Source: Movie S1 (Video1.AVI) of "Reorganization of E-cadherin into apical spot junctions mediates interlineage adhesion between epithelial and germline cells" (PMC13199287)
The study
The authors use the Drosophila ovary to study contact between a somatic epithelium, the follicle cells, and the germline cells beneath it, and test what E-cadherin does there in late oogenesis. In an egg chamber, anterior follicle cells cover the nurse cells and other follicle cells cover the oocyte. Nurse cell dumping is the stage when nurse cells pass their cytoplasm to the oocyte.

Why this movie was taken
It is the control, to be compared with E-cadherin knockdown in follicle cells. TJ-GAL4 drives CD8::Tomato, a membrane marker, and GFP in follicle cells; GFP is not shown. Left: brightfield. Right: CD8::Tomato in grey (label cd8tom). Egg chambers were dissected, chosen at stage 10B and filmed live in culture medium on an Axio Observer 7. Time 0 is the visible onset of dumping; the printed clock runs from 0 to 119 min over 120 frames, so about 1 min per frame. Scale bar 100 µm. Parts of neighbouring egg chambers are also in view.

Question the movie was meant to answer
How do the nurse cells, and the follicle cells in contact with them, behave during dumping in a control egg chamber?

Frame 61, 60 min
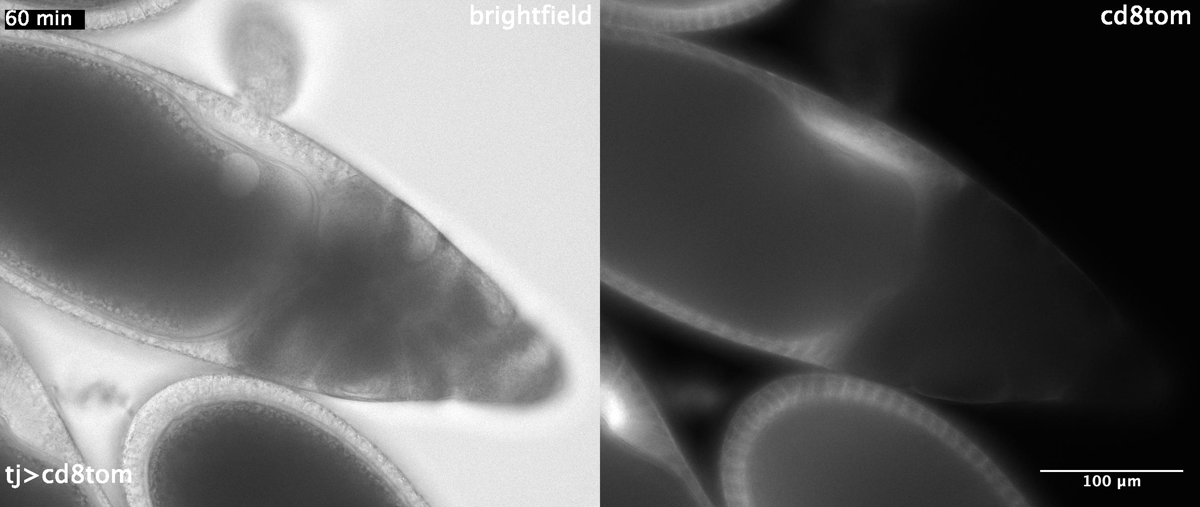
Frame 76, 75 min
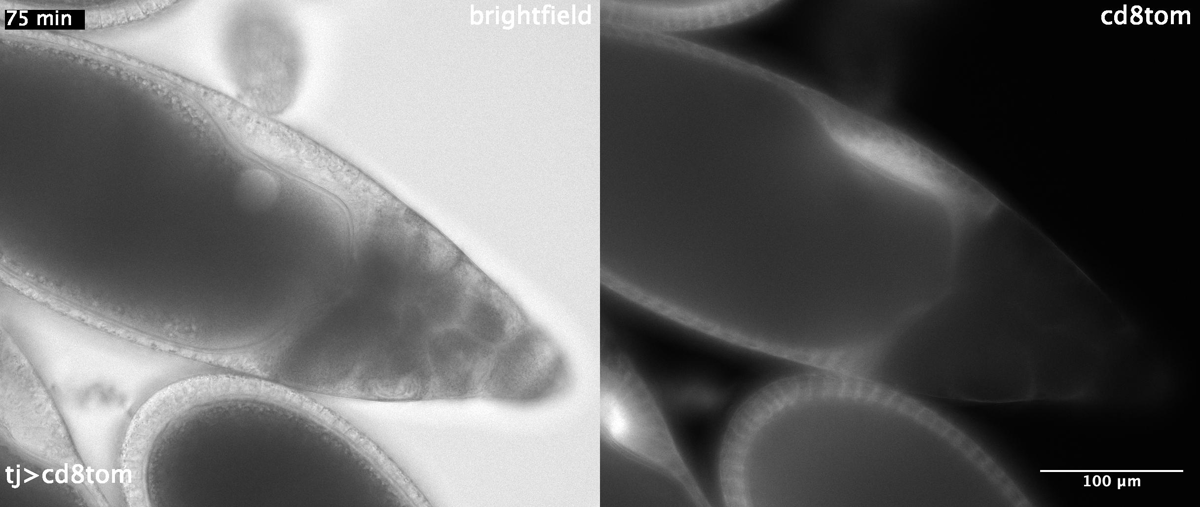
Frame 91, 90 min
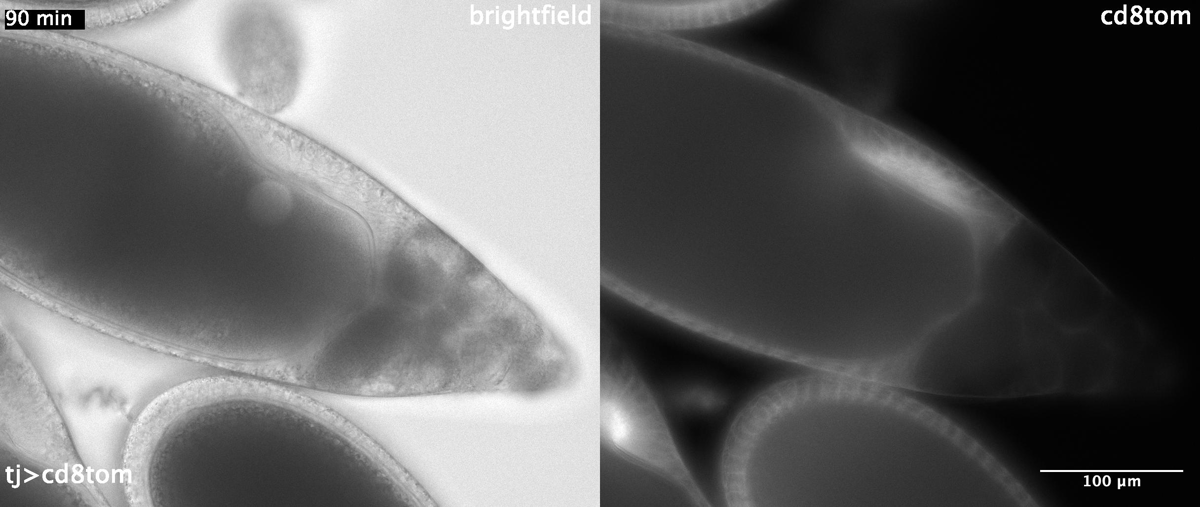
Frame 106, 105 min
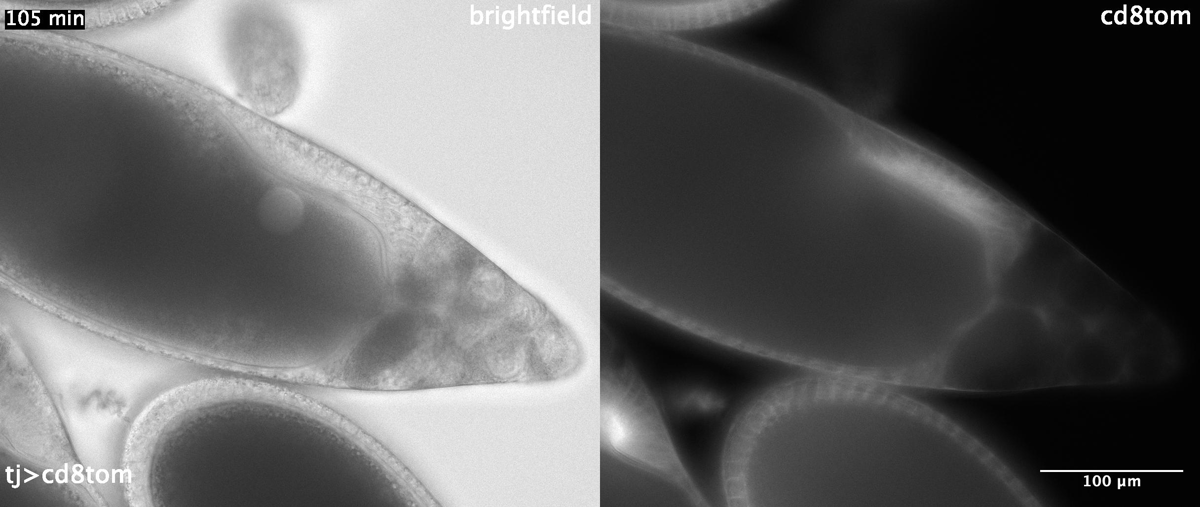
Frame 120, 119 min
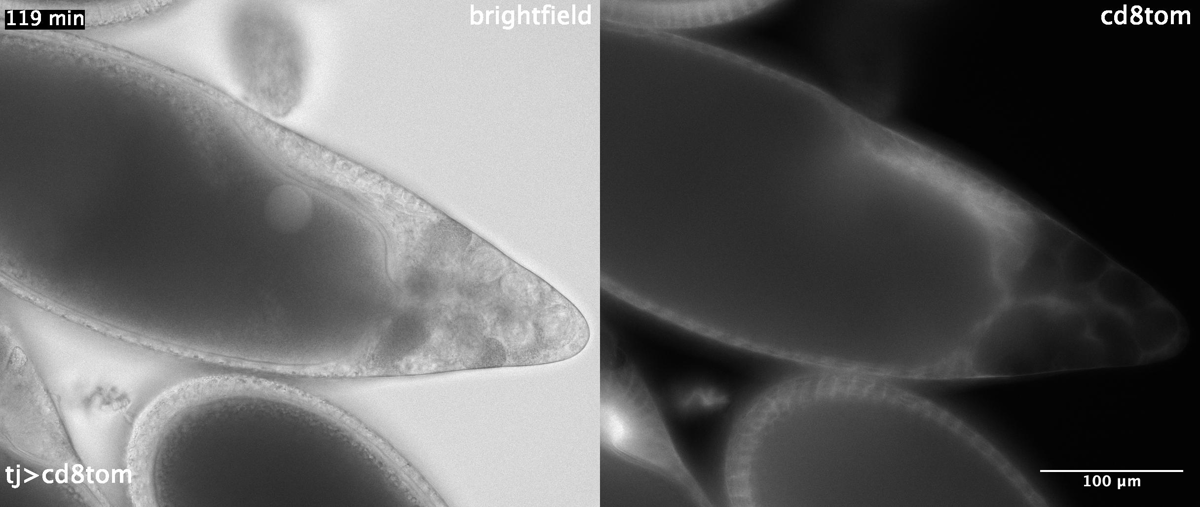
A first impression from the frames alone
The probable oocyte nucleus lags behind the advancing anterior face, then keeps pace with it. Seen: the body is carried forward, but its separation from the anterior face grows from roughly 40 µm at frame 52 to roughly 65 to 70 µm by about frame 82 (my estimate from the close-ups). It then stays about constant while both creep forward. This refines the note that it simply travels with its corner: during fast transfer it moves at about half the speed of the face. Known: the nucleus is held at the dorsal-anterior cortex before this stage. Inference: it may be tethered to lateral cortex that stretches less than the front, or incoming cytoplasm may accumulate ahead of it.

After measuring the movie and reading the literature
Egg-cell nucleus lags advancing front during dumping
In one filmed fruit-fly egg chamber, as nurse cells emptied into the egg cell, a clear body that is probably its nucleus moved forward at about 60% of the speed of the egg cell's front, fell about 25 µm further behind it, and then kept pace; what holds it back was not tested.

The cause of this lag could not be tested: the movie is one chamber in one focal plane, without markers for nuclear envelope or oocyte membrane and without any perturbation. The second movie shows no identifiable oocyte nucleus, even after contrast enhancement. What follows holds for 1 of 1 chamber.

Seen. A round clear body under the dorsal follicle cells, very probably the oocyte nucleus, becomes sharp by about frame 54. Its distance to the anterior face along a 25° ray is 51 µm at frame 52, 56 at 60, 75 at 82, 78 at 100 and 75 at 120; three of three usable rays show growth followed by levelling. During fast transfer it moves at 1.4 to 0.9 µm/min and the face at 2.3 to 1.3, about 60% and not half. The levelling falls nearer frame 95 than 82. Defocus does not explain it, because most growth follows the time the nuclear edge is sharp and its width is then stable. Drift is small and cancels.

Seen around it. The dorsal follicle layer moves in a gradient, fastest at the front corner. From frame 60 to 90 the face advanced 50.8 µm, corner follicle cells 44-48, cells beside the nucleus 37-44 and the nucleus 30.7. Patches beside the nucleus outran it in 47 of 47 tracks at frames 56-66, falling to 40 of 50 at 106-116; they overlap and come from one tissue.

Against a simple reading. The excess is smallest in the row nearest the oocyte, 5.3 µm in the first ten minutes, about 2 in each of the next three intervals and none at the end. Another set of tracks gives less. So stretch of the layer and bulging of the face account for much of the gap, and true slip for perhaps 15-45%. Sliding of follicle cells over the oocyte could even remove that share. An apparent widening between nucleus and dorsal membrane failed on two of three rays and is withdrawn.

Inferred. The nucleus is carried by stretched cortex or ooplasm and not held at a fixed distance from the anterior membrane. Accumulation of incoming cytoplasm ahead of it remains possible.

The source paper concerns follicle-nurse cell adhesion and does not report this in the text, figures and supplements examined. The nearest paper, a review, calls the position fixed through dumping; the advancing front is known. What remains new is the changing distance in one chamber. Three-dimensional imaging with membrane and envelope markers in several chambers would settle it.

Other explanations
1) Nucleus fixed to lateral cortex, all lag from stretch of cortex and bulging of the face (about 25%). For: epithelial speed gradient; slip against the nearest follicle row falls to zero late. Against: nearest-row excess in f56-96; but follicle cells may slide over the oocyte, so this is not excluded.
2) Incoming cytoplasm accumulates ahead and separates nucleus from front (about 10%, may act together with the above). For: the gap grows while the front is fast and stops as it slows. Against: nothing specific; flow near the nucleus was not measurable. Granules behind the nucleus move slower (1.26, 0.84, 0.46 µm/min), but with weak tracks (minimum correlation 0.75; two others 0.47-0.55).
3) Focus or projection artefact (about 5%). For: blur before f54 makes the first gap values uncertain; no 3D. Against: 56 to 75 µm of the growth comes after the nucleus is sharp, with stable edge width; follicle texture moves with the face. Face-line contrast does vary.
4) The body is not the oocyte nucleus (under 10%, independent of the others). For: unlabelled. Against: a single round clear disc of 14-17 µm radius, at the dorsal-anterior site.

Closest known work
Nearest: PMC10814754 (opened; review, its figure images not seen). It says the nucleus stays in a fixed antero-dorsal position, close to if not attached to the membrane, despite dumping; that anterior and lateral attachment are separate; and that upkeep of position from stage 7 to nuclear breakdown is largely unexplored. Same: it stays antero-dorsal. Left as new: a live measurement in one chamber that its distance to the anterior face grows by about half during dumping, then levels. Its Fig 2B (fixed, stages 8-13) may already show such a trend.
PMC10112906 (opened): dumping pushes the centripetal epithelium forward, mean 23 µm, n=7. Explains the moving front; nuclear tracking not in the passages returned.
PMC11001887 (opened): follicle-cell expansion wave as the oocyte elongates during dumping; no nuclear position in the passages returned.
PMC5414183 (opened): live 3D tracking of the nucleus, but at stages 6-7; after contact it does not appear to detach.
PMC11708215, PMC10931788 (opened): live dumping; no oocyte-nucleus tracking in the passages returned.

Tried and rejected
Withdrawn: separation of the nucleus from the dorsal membrane, first read by eye, not upheld on 2 of 3 traced rays. Narrowed: "half of the lag is slip", now about 15-45% and unsettled. First automatic face trace followed wrong lines and was replaced by a seeded one; the 30° trace was discarded after f84. Nuclear positions before f54 are not relied on. Two granule tracks too weak to use. Drift and defocus checked and rejected as the cause. Movie 2 re-examined with enhanced contrast; no nucleus found. All ten literature searches were used; none returned a late-stage live track of the oocyte nucleus.

